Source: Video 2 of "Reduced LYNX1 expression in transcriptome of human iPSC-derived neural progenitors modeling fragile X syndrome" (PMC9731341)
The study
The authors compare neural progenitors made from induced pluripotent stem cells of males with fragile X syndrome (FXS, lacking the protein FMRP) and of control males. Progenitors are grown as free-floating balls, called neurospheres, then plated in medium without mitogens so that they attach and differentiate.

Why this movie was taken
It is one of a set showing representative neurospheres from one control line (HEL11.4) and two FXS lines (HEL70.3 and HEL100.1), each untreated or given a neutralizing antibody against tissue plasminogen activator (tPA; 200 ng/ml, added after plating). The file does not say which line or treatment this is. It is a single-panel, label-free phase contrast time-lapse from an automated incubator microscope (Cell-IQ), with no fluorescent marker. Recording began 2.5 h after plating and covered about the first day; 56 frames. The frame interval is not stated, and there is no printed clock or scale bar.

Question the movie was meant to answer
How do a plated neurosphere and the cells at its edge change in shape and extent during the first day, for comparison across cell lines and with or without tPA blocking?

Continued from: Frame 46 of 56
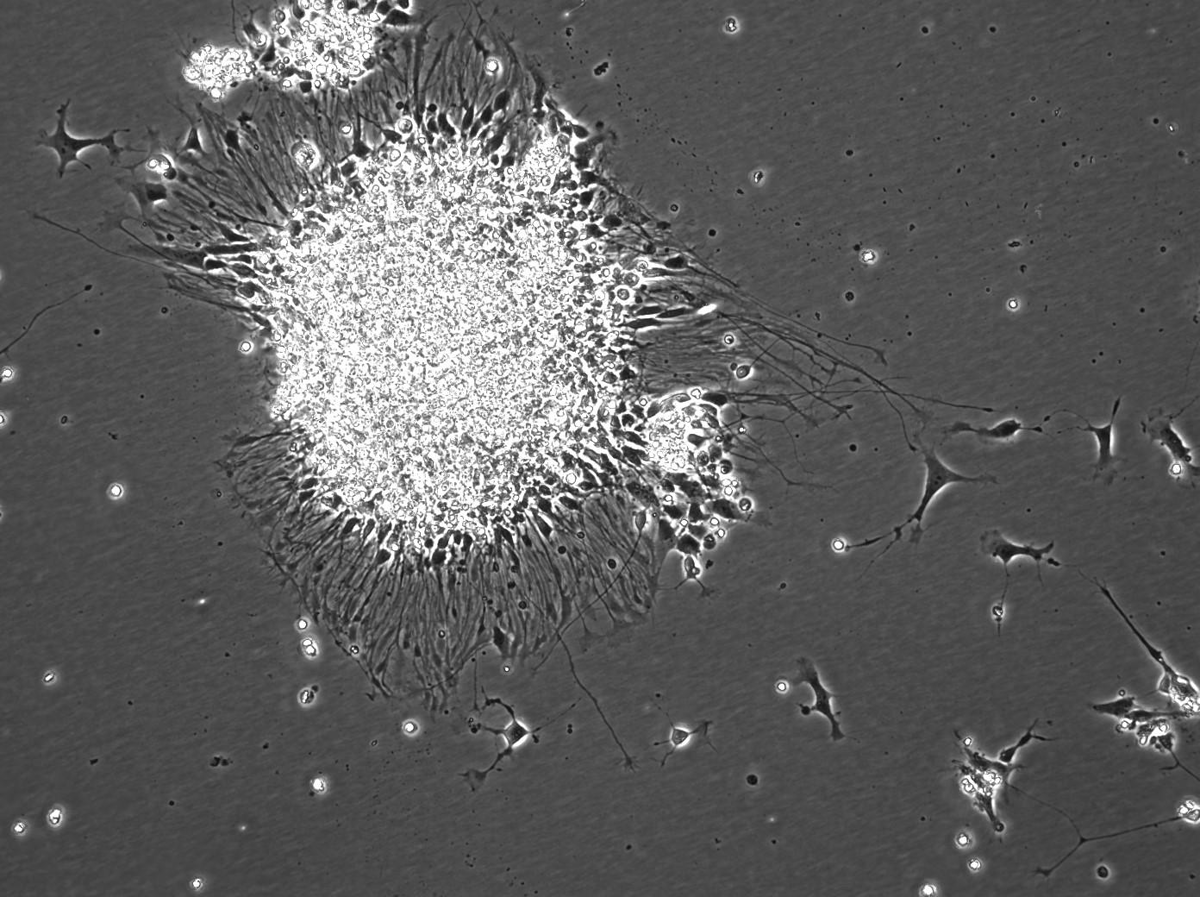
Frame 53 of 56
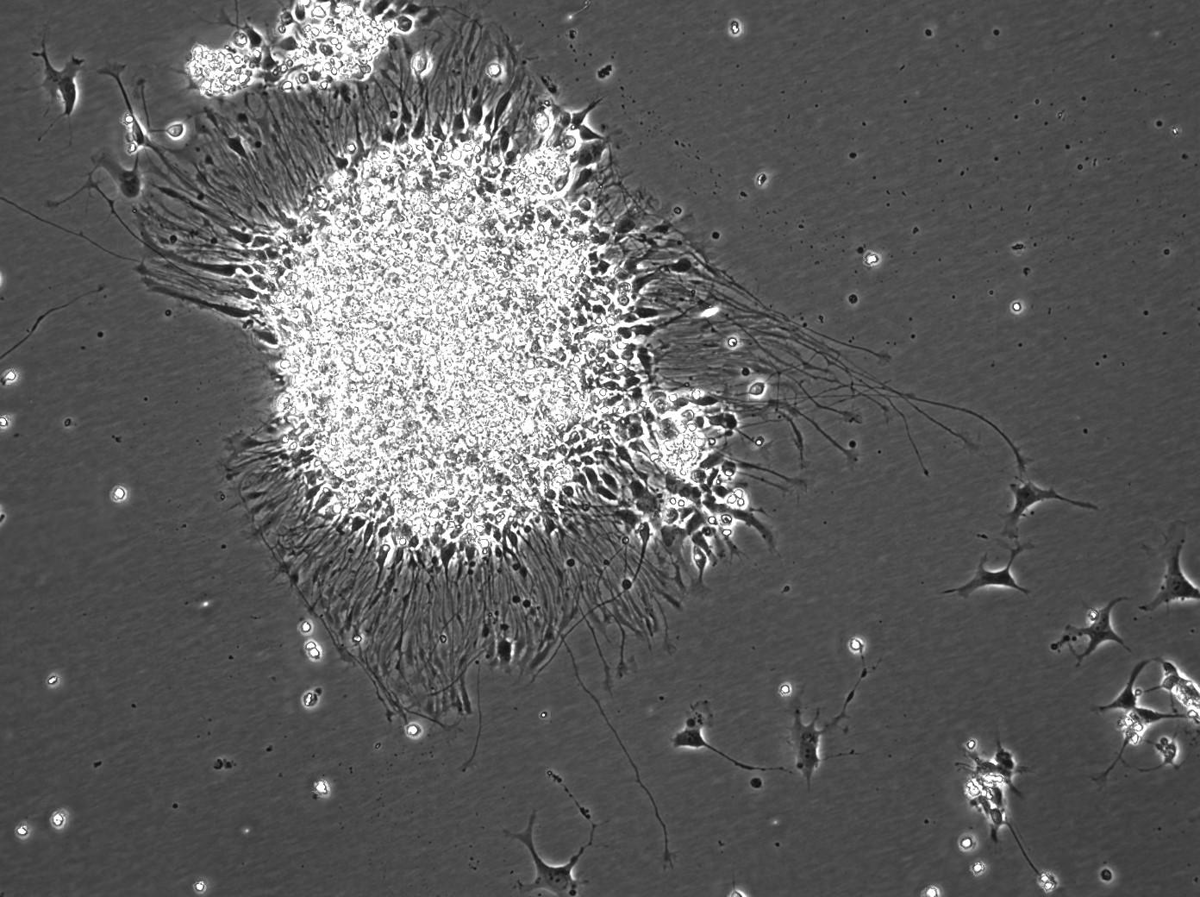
The sphere's slender processes are still lengthening from a stable base, while most free cells wander without a shared direction. The active flank's longest process has advanced and curved after the probable sisters as they crawled past, and its tip now meets the nearer one. The long lower-fringe process has grown outward steadily, and one at upper left now runs out of view. Such persistent growth suggests microtubule-supported, neurite-like extension rather than cycling protrusions, but without markers it could be radial glial. The core and bare rim are little changed.

The slender cell has moved steadily outward to the edge of view, staying compact for much of the way. The probable sisters converged again. The towing migrant turned back toward the satellite, then swung below it with its rounded cell still attached by a beaded tail, so the attachment survives repeated turns. The lower cell finally left the fringe tips, trailing a beaded thread, probably a retraction fibre.

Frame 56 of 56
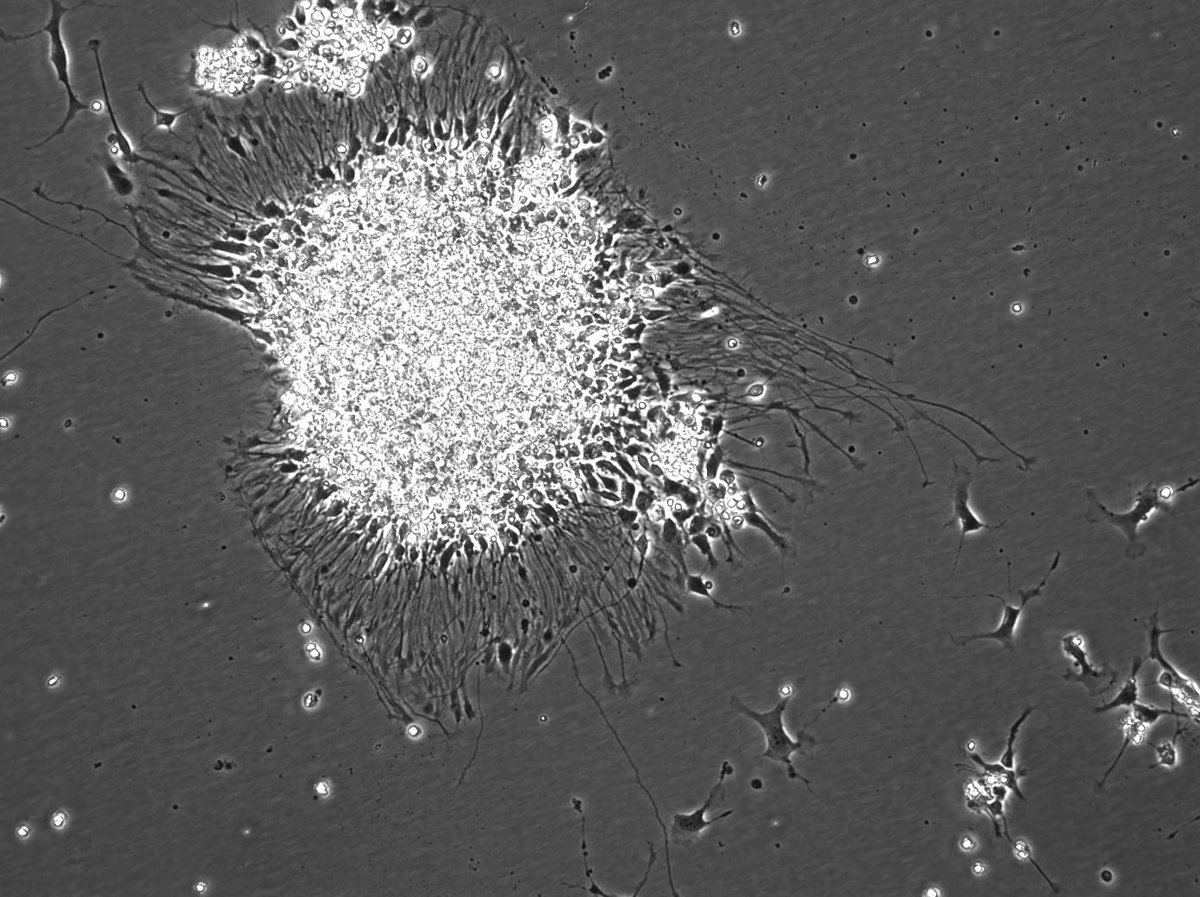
The sphere ends the recording with a thick core, a stable fringe and a few growing processes, so cells are leaving its edge while the mass itself has not dispersed. The active flank's longest process keeps its reach after the nearer sister crawls away. Continued contact is therefore not needed to hold it out, probably because its tip has its own substrate adhesions. The long lower-fringe process also grows on, now out of view.

The satellite is still releasing cells: one slid its body out from the lower margin, then turned sideways with a thin leading process. Below it, the towing migrant and the broad daughter cell closed in, met and separated, again resembling contact inhibition, though the migrant kept its towed cell. At upper left, a cell that had rounded up at the edge of the fan has respread with new processes; it had been flat there earlier, so rounding can be a passing state and does not by itself mean death. Without the line, treatment or a matched comparison, none of this can be assigned to FMRP or tPA.

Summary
The neurosphere anchors through its basal rim, pushes adherent processes outward and releases some cells, while its thick core widens without dispersing. The interval is unstated; spreading 56 frames evenly over a day would give roughly 25 min each, so times are approximate. At 2.5 h (frame 1) only a short fringe surrounded the core. By frames 6-23 (about 5-12 h) cells had elongated into dense radial arrays, probably through actin-driven protrusion and integrin adhesion, and the sphere had grown up to a nearly stationary small aggregate, which became a lobe. Thereafter the general fringe lengthened slowly, while selected processes kept extending toward frame 56. One slender rim cell left around frames 28-36, and its leading process collapsed by frame 43. Free cells repeatedly extended, compacted and turned, without a shared outward direction. One divided by frame 38 and another almost certainly by frame 41, so some progenitors still cycled without mitogens. Migrants also picked up and towed rounded cells. The satellite released a cell late in the movie. Neuronal or radial glial identity remains unproven.

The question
Partly. This movie describes one sphere's edge well: the short fringe of frame 1 became a dense radial zone by frame 23, then grew more slowly as a few processes extended far beyond it (frames 33, 43 and 56). The lower fringe deepened about three- to fourfold by frame 23 and nearly fivefold by frame 56. The core stayed thick, but its packed area grew by roughly a third by frame 23 and by about half by the end, mainly on the upper side and including the joined aggregate. Outgrowth was uneven, with part of the rim nearly bare throughout. Edge cells elongated, and some moved their bodies outward or detached (frames 28-36). The comparison across lines or with tPA blocking is not answered at all: this is one sphere of unknown line and treatment, and neighbouring aggregates complicate its apparent extent. Two companion movies, also unlabelled, show spheres with a more loosened core or many more long, branching processes, so spheres in the set clearly differ, but the cause cannot be assigned.

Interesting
First, the rim facing the satellite produced the longest processes, while the opposite rim stayed almost bare (frames 23-56). Attractive cues, deposited matrix or uneven sphere contact could explain this. The asymmetry is clear; its cause is not. Plating spheres alone or at set distances, on uniform laminin, would separate these.

Second, free cells repeatedly approached, touched and parted, and the slender cell's process was lost around one such encounter (frames 33, 42-43, 53-56). Contact repulsion, perhaps through Eph-ephrin signalling, is possible, but I am only moderately confident: the process had already shortened when contact was first seen, and the contact was at the cell's rear. Faster imaging, tracking against chance encounters and Eph blockade would test it.

Third, migrating cells picked up rounded bodies that had sat still and carried them, sometimes on beaded tails (frames 29-56). One body did not move for 28 frames until a migrant crawled against it; another was dragged, left behind back at its starting place, and later carried off. Towing is well supported, but the body could be a dying cell, a living cell or shed cytoplasm. Nuclear, membrane and annexin V labels would distinguish these, and pH-sensitive dyes would show whether bodies are later engulfed.

